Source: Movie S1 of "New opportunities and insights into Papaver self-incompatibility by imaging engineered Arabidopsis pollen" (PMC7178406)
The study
Self-incompatibility (SI) is a genetic system that prevents self-fertilisation. In poppy it uses a pollen membrane protein, PrpS, and a protein secreted by the stigma, PrsS. The authors express poppy PrpS in Arabidopsis pollen, grow the pollen tubes in vitro, add recombinant PrsS and film the cells live.

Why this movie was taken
It is part of the basic test of the in vitro assay and of the activity of the recombinant protein. Two pollen tubes, both expressing PrpS1, are shown one above the other. Upper panel ("Mock"): germination medium (GM) is added. Lower panel ("SI"): recombinant PrsS1, the matching partner of PrpS1, is added. The labels "+GM" and "+PrsS1" name the additions; the exact time of addition is not stated. The images look like transmitted light, with no fluorescent marker shown. One frame per second; the printed clock runs from 0 to about 6.5 min. The scale bar length is not given.

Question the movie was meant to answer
How does each pollen tube behave over time after addition of medium or of PrsS1, and do the two differ?

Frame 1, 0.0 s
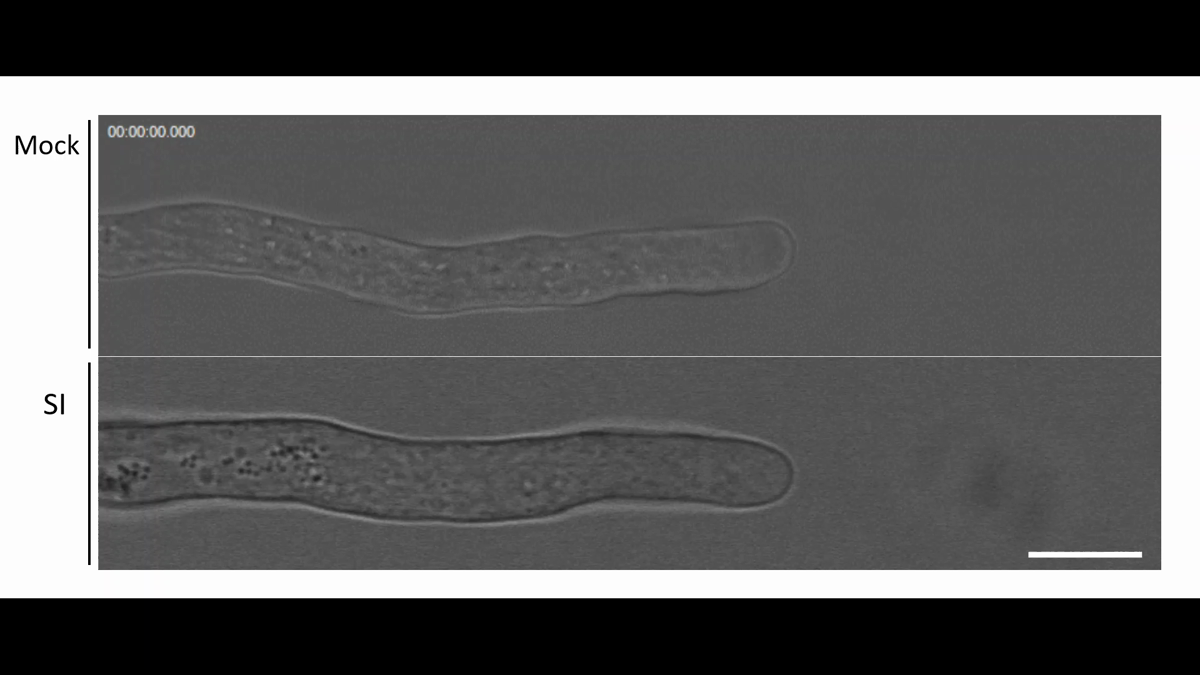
Each pollen tube is a single cell that extends only at its dome. In growing tubes generally, actin cables carry secretory vesicles forward, they fuse at the apex to add membrane and pectin, and turgor stretches the soft new wall, while a tip-focused calcium gradient, proton gradients and Rho-type GTPases keep secretion in place. Larger organelles turn back behind the apex, leaving a vesicle-rich clear zone.

These Arabidopsis tubes also carry poppy PrpS1, and the experiment asks whether its matching ligand, PrsS1, is enough to shut that machinery down. In poppy, the matched pair triggers calcium influx, cytosolic acidification and actin rearrangement, which stop growth and lead to programmed cell death; medium alone controls for the disturbance of adding liquid.

At time zero both cells look intact and turgid, with smooth walls and rounded apices. The mock tube has a granular shank behind a smoother tip, consistent with the polarised layout of a growing cell. The SI tube's apex is also fine-textured, with a cluster of dark granules well back in its shank, probably organelles or storage bodies; its heavier outline may be only focus. Neither addition is marked yet, and one frame cannot show whether either tube is growing or streaming.

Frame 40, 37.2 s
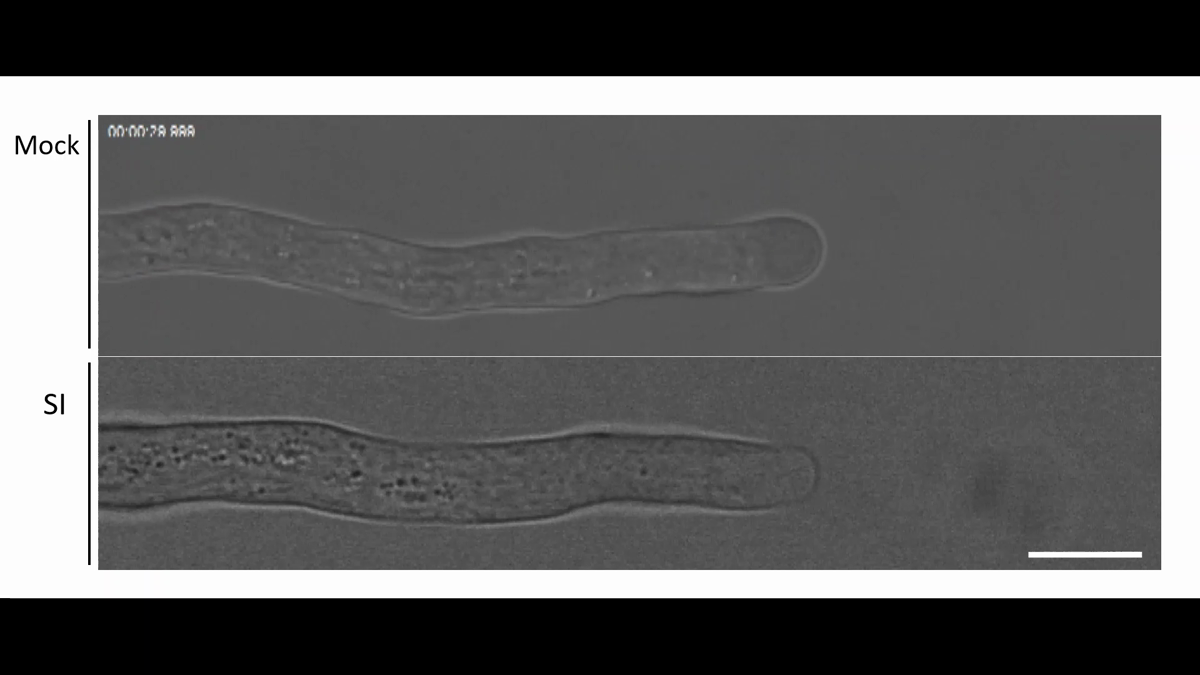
Both tubes are growing, so their secretion machinery is working and carrying PrpS1 has not by itself stopped the cell. By the movie's clock, in about 29 s the mock apex advances roughly a quarter of a scale bar and the SI apex slightly less, while the older shank walls keep their shape. Extension is therefore confined to the dome, where vesicle fusion probably supplies soft wall that turgor stretches.

Cytoplasmic transport is also active. In the SI tube the dark granules regroup and spread, some reaching further forward but stopping well short of the apex. Such streaming normally depends on myosin moving along actin cables, so those cables are probably still intact. The mock tube's granules also change position, and its apex stays clear.

The mock dome has become rounder and slightly wider, whereas the SI dome is narrower and fainter, perhaps because it is tilting out of focus. No addition is labelled yet, so these differences cannot be assigned to PrsS1; this looks like baseline growth.

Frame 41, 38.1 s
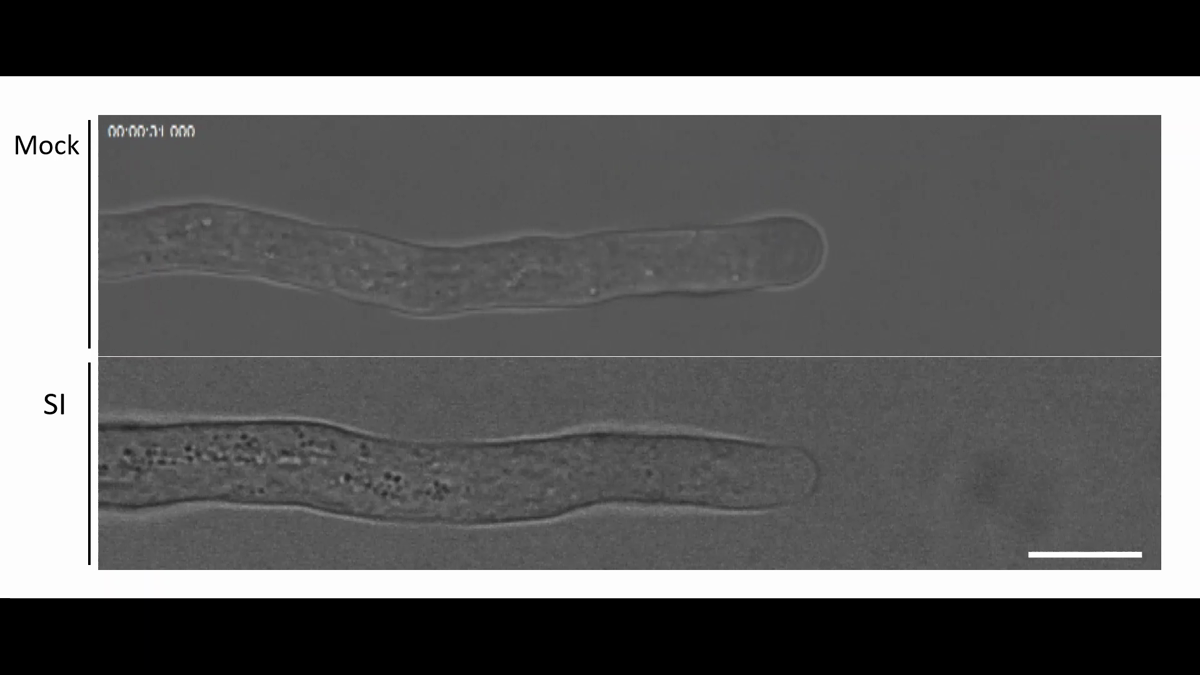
Neither tube has measurably grown in this 1 s of the movie's clock. At the earlier rate each apex would advance only about a hundredth of a scale bar, so this is no sign of arrest, and both domes keep their shape.

Organelle transport is the visible activity. In the SI tube, two groups of dark granules in mid-shank rearrange internally and shift slightly back from the tip, by about 0.05 and 0.1 scale bar, although single granules cannot be matched with certainty. Organelles therefore move several times faster than the wall extends, as expected if myosins carry them along actin cables; the backward shift fits the return stream. In the mock tube, some granules change position while a bright one near the shank wall barely moves, perhaps because it is off a track.

Neither addition is labelled yet, and continued streaming in both cells still reads as baseline.

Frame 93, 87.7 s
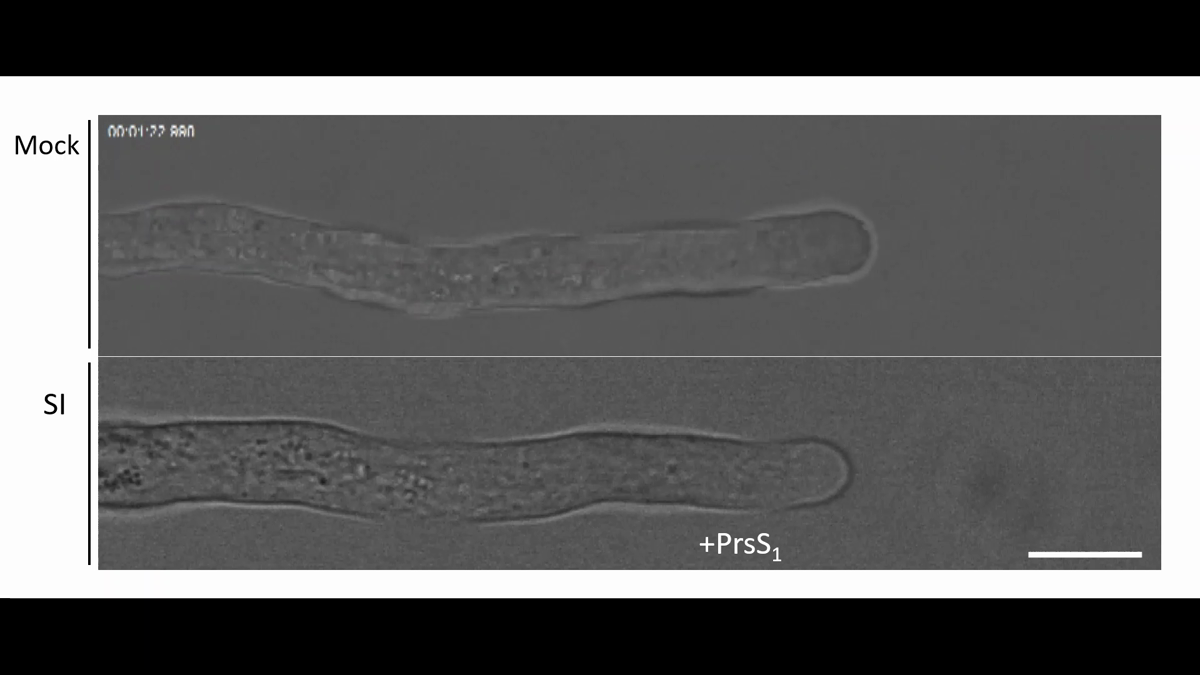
The PrsS1-treated tube is still alive and growing, but it may be starting to slow. The ligand label appears by about 40 s on the movie's clock. From 31 s to about 83 s the SI apex advances nearly a third of a scale bar, with less than half of that gain in the second half. The mock apex advances almost half a bar at a steady pace, with no medium addition labelled yet. Slowing would fit PrsS1-PrpS1 signalling beginning to disturb tip secretion, perhaps through calcium, but growth rate fluctuates naturally, so one tube over this time cannot settle it.

Transport has not stopped. In the SI shank, dark granules disperse and regroup farther back, while isolated ones appear and disappear nearer the tip. Actin tracks are therefore probably still working. Both cells keep a smooth apical zone and an intact dome; the SI dome's return to a crisp outline supports focus as the reason it looked faint earlier.

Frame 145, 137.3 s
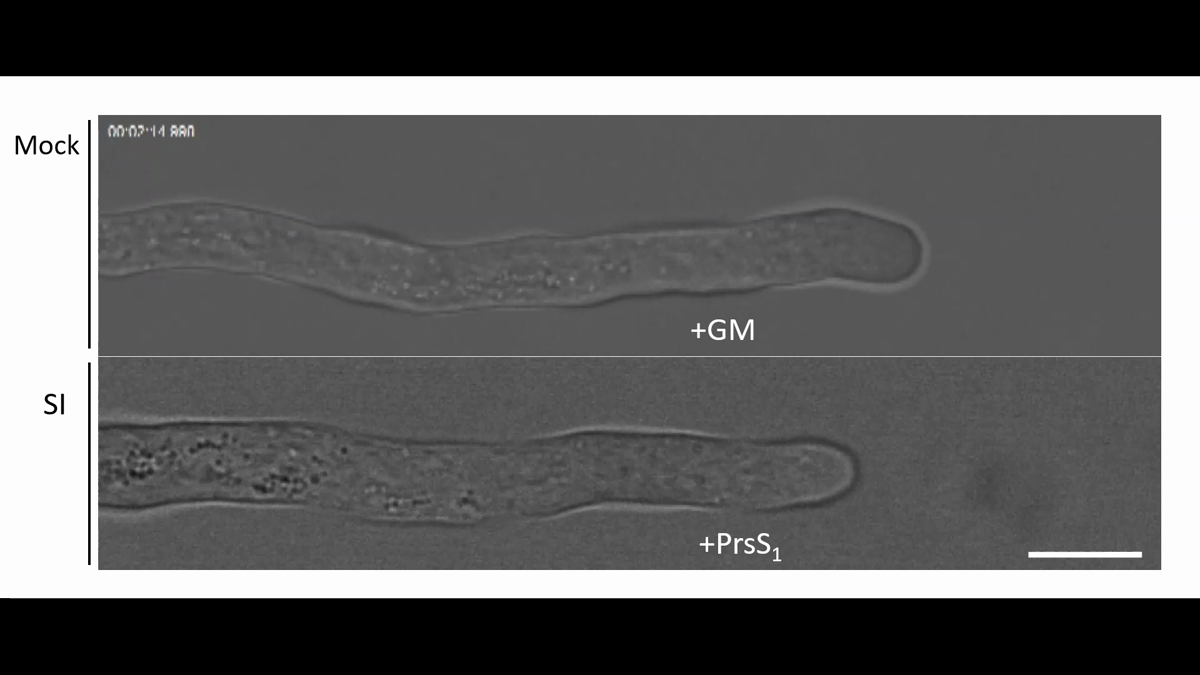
The SI tube has nearly stopped growing while the mock tube continues, so the earlier hint of slowing now looks like real arrest. Over 52 s on the movie's clock, the SI apex gains only about a twentieth of a scale bar, most of it before 1:45, roughly a minute after the PrsS1 label appeared; related PrpS1-expressing Arabidopsis tubes arrest on a similar timescale [PMC9796540]. The mock apex advances nearly half a bar at its previous steady rate, with no pause after the medium label appears at about 1:26. Its new dome is narrower than the wall just behind it, probably a normal adjustment of the growth zone.

The SI cell has not burst or collapsed, and its organelles still stream. Rear granules drift toward the grain by nearly 0.4 bar per 9 s, while others run forward along one flank, so tip extension fails before bulk transport does. Moving granules now come within about 0.4 bar of the arrested apex, against half a bar or more before, suggesting that the zone excluding organelles is loosening. In other such tubes, actin enters the tip within seconds of PrsS1 [PMC9796540]; similar disruption probably halts secretion here, though neither is visible.

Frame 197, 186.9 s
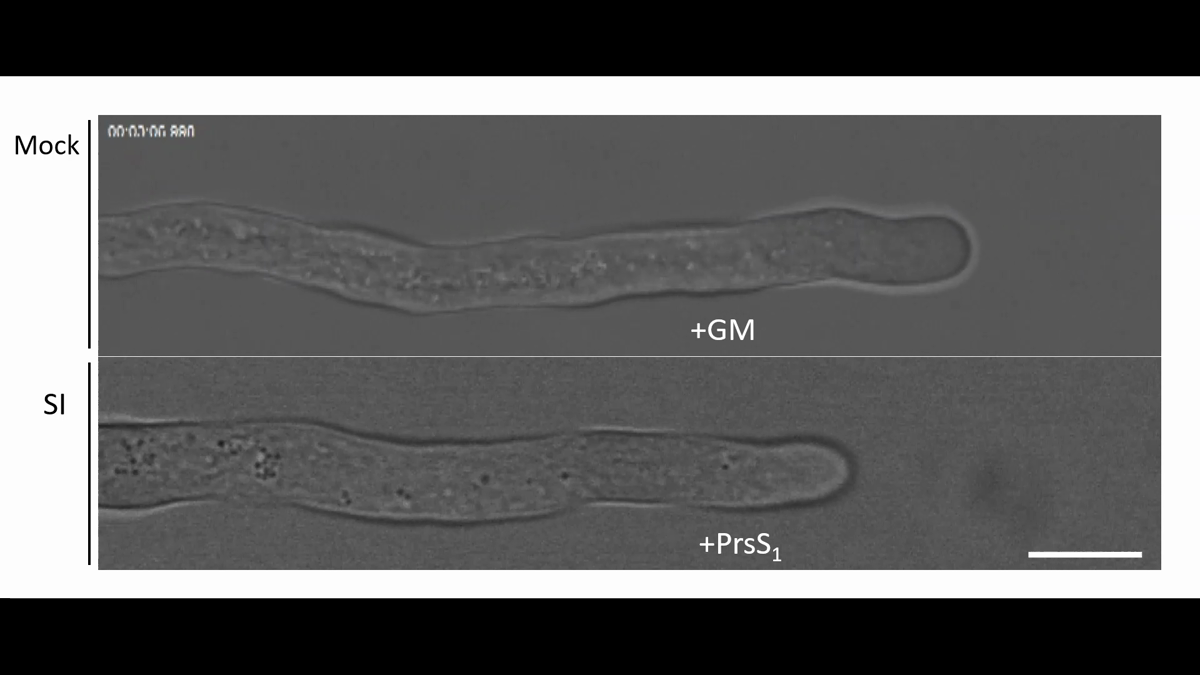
Growth of the SI tube has now stopped completely, but the cell keeps its shape, so it is probably still turgid, and it goes on transporting organelles. Over 52 s of the movie's clock its apex gains nothing; the slight apparent retreat is within focus and tube drift. The mock apex advances about 0.4 scale bar at its usual rate, adding an even cylinder of new wall while its clear zone moves forward with the tip. Medium therefore does not cause arrest in this comparison, which favours PrsS1-PrpS1 signalling.

In the SI shank, clusters of dark granules drift back toward the grain, by roughly 0.4 bar per 9 s, and the big groups thin out. Along one flank other granules still run toward the tip, and one group advances before turning back, so traffic continues in both directions. Some actin tracks must still work, and arrest more likely reflects failed apical secretion or wall loosening than collapse of the whole actin network. The outermost dome looks smooth, but moving granules still reach within about 0.4 bar of the apex, so the wider organelle-free zone of the growing tip has not come back.

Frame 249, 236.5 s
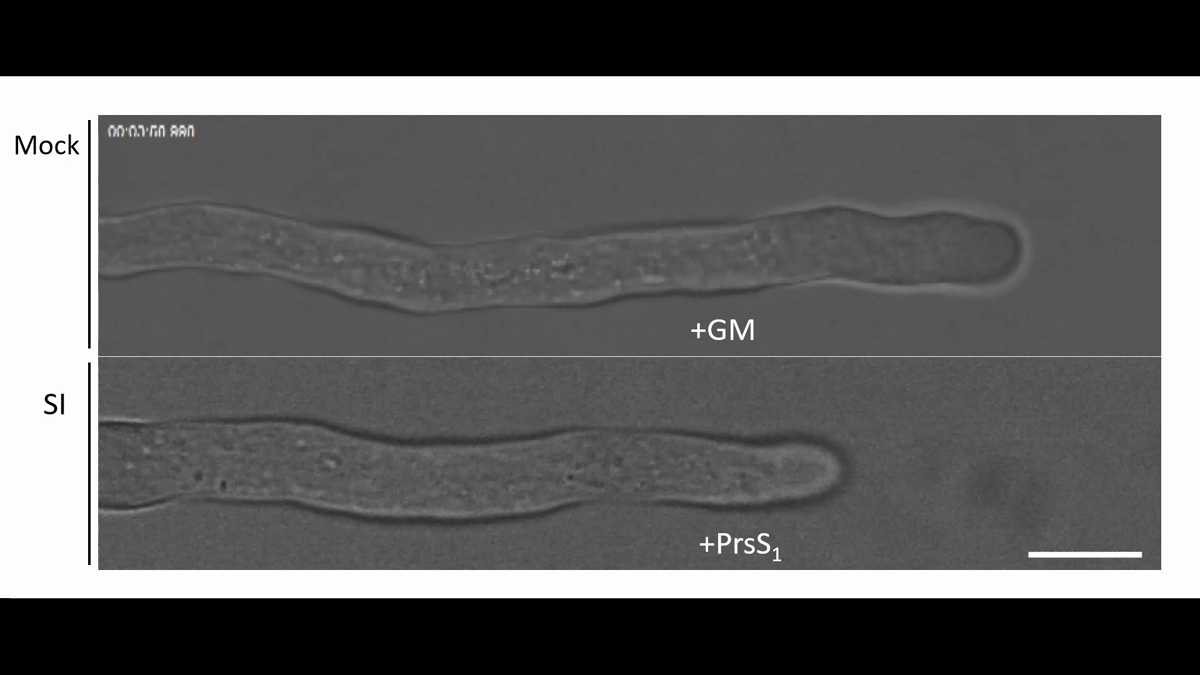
The SI tube stays arrested, and its organelle transport now seems to be slowing too. Its apex gains nothing over about 52 s of the movie's clock, its slight apparent retreat again within focus drift. In the shank, the large groups of dark granules pass back toward the grain and mostly leave view. What look like the same smaller granules drift back about 0.2 scale bar per 9 s at first and nearer 0.1 later, and one in mid-shank almost halts. Single granules are hard to match, so this is tentative, but it would fit weakening actomyosin transport. In poppy, SI breaks down and reorganises actin within minutes; here the filaments are unseen, and low ATP or acidification could also slow myosins.

The mock apex advances about 0.45 bar at its steady rate. Its dome is again wider than the slight waist behind it, probably from small shifts in where new wall yields, and its organelles still stop well short of the tip. The SI cell keeps its outline, so nothing visible indicates lysis.

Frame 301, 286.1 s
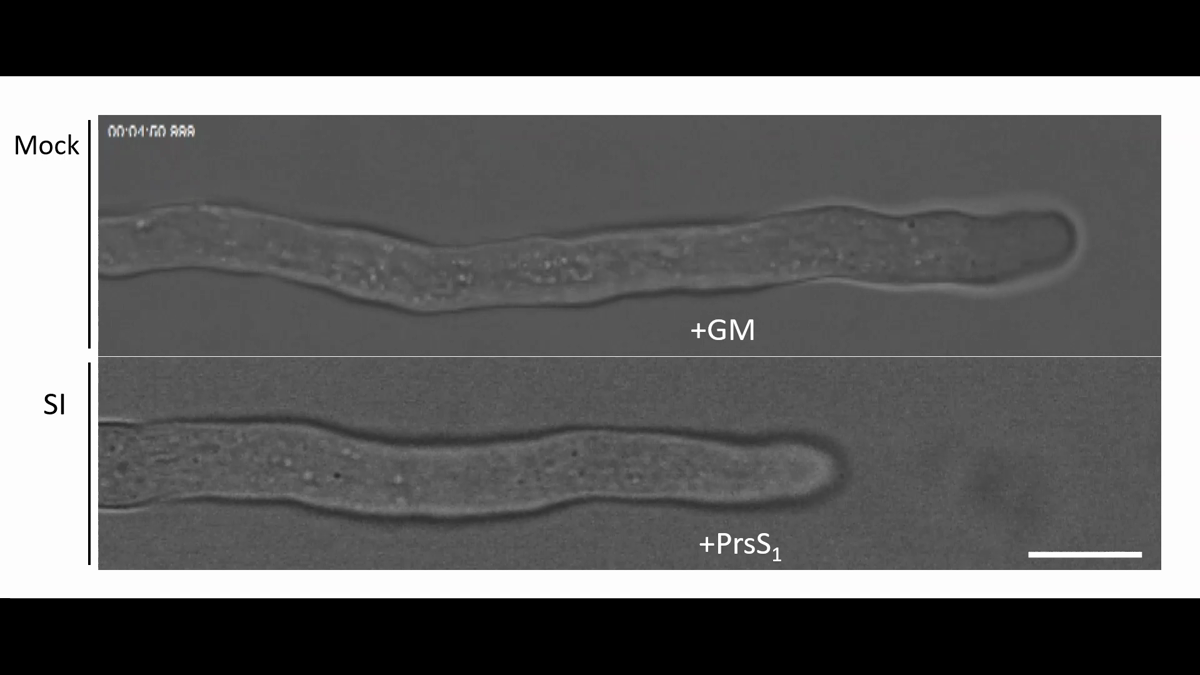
The SI tube remains arrested, and its slowing transport now looks more convincing. Its apex gains nothing over about 52 s of the movie's clock. What appears to be one dark granule in the rear shank drifts toward the grain by about 0.17 scale bar per 9 s, then 0.1, then almost stops, while another nearer the tip seems to hold its place late on. Finer granules still change position, so movement has not ceased. Weakening actomyosin transport is the likely reading, through altered actin, low ATP or acidification, but granules leaving the focal plane could mislead.

The mock apex advances nearly half a bar at its usual rate and turns slightly to one side, probably because secretion is a little off-centre. Its organelles move forward faster than the tip, halving the granule-poor zone from about two bars to one while keeping the dome clear. Transport and growth therefore both persist in medium. The SI outline remains intact, with no visible lysis.

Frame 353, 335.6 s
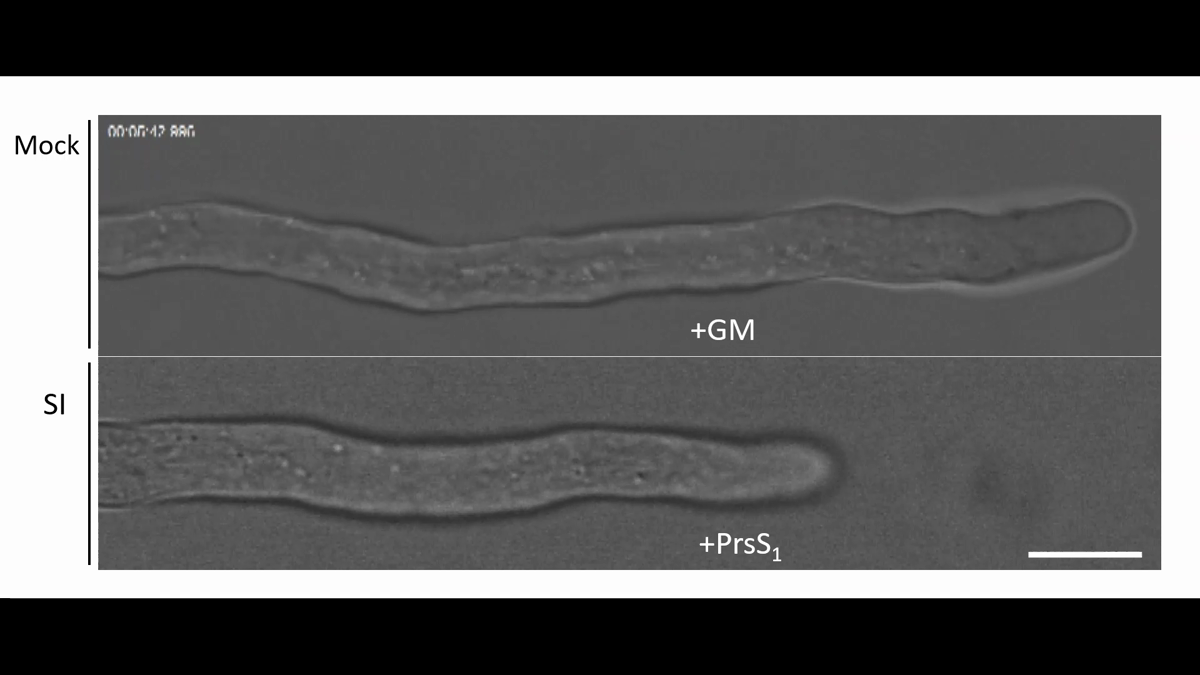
The SI tube's directed organelle transport has now stopped. At the start of these 52 s the rear granules still creep toward the grain, by about 0.04 scale bar per 9 s; by about 5:10 on the movie's clock this drift has ended along the whole shank. A dark granule in the forward shank and another farther back then stay within a few hundredths of a bar, and a bright granule between them shifts early on, then holds its place. Only faint local change remains. Because the stationary granules remain visible, loss from the focal plane is a weaker explanation; they are probably no longer being hauled by myosin, or are caught in altered actin. Blocking actin or myosin leaves lipid droplets in Arabidopsis pollen tubes with only a residual wobble [PMC10346980]; low ATP or acidification could also contribute. The SI apex still gains nothing, and the cell keeps its outline.

In the mock tube, granule groups form lengthwise streaks and regroup within seconds, so streaming remains vigorous. Its apex adds nearly half a bar, still veering to the same side with a more tapered dome, probably from off-centre secretion. Granules keep back from the dome. The matched ligand is thus associated with loss first of growth, then of bulk transport.

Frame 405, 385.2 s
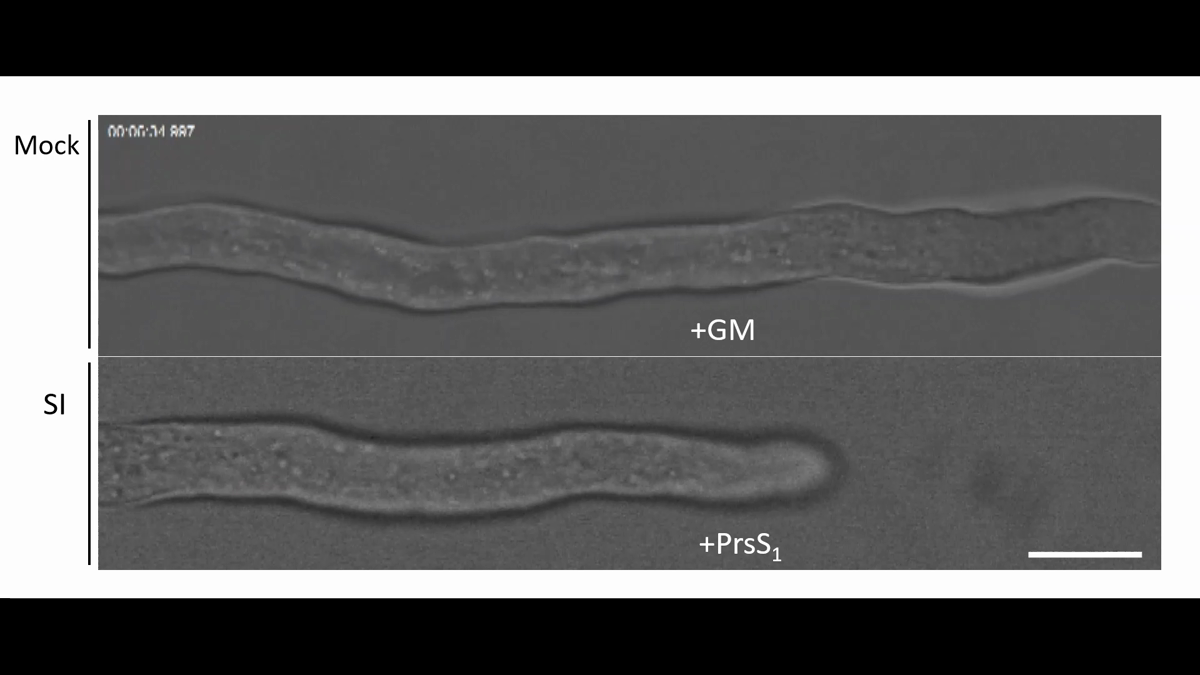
The SI tube stays arrested and its organelles no longer travel, yet the cell remains intact. Over these 52 s on the movie's clock its apex gains nothing. Much of the granule pattern along the shank is kept from start to finish, shifting only about 0.03 scale bar toward the grain in step with the wall, so the tube slides slightly as a whole. Some granules fade and others appear by the end, which a slow focus shift or small local movement could explain. Failed actomyosin transport remains the likely cause; dead cytoplasm would look similar, and without a viability or actin marker this movie cannot show whether programmed death has begun.

The mock tube still grows, gaining about a fifth of a bar in the first 26 s before its apex leaves view near 6:10. The dome swells and the new wall bends back from its earlier veer, suggesting that the secretion site has re-centred. Shank granules still stream in lengthwise streaks and regroup within seconds. The contrast supports PrsS1-PrpS1 signalling stopping growth first, then bulk transport, though it rests on one tube each.

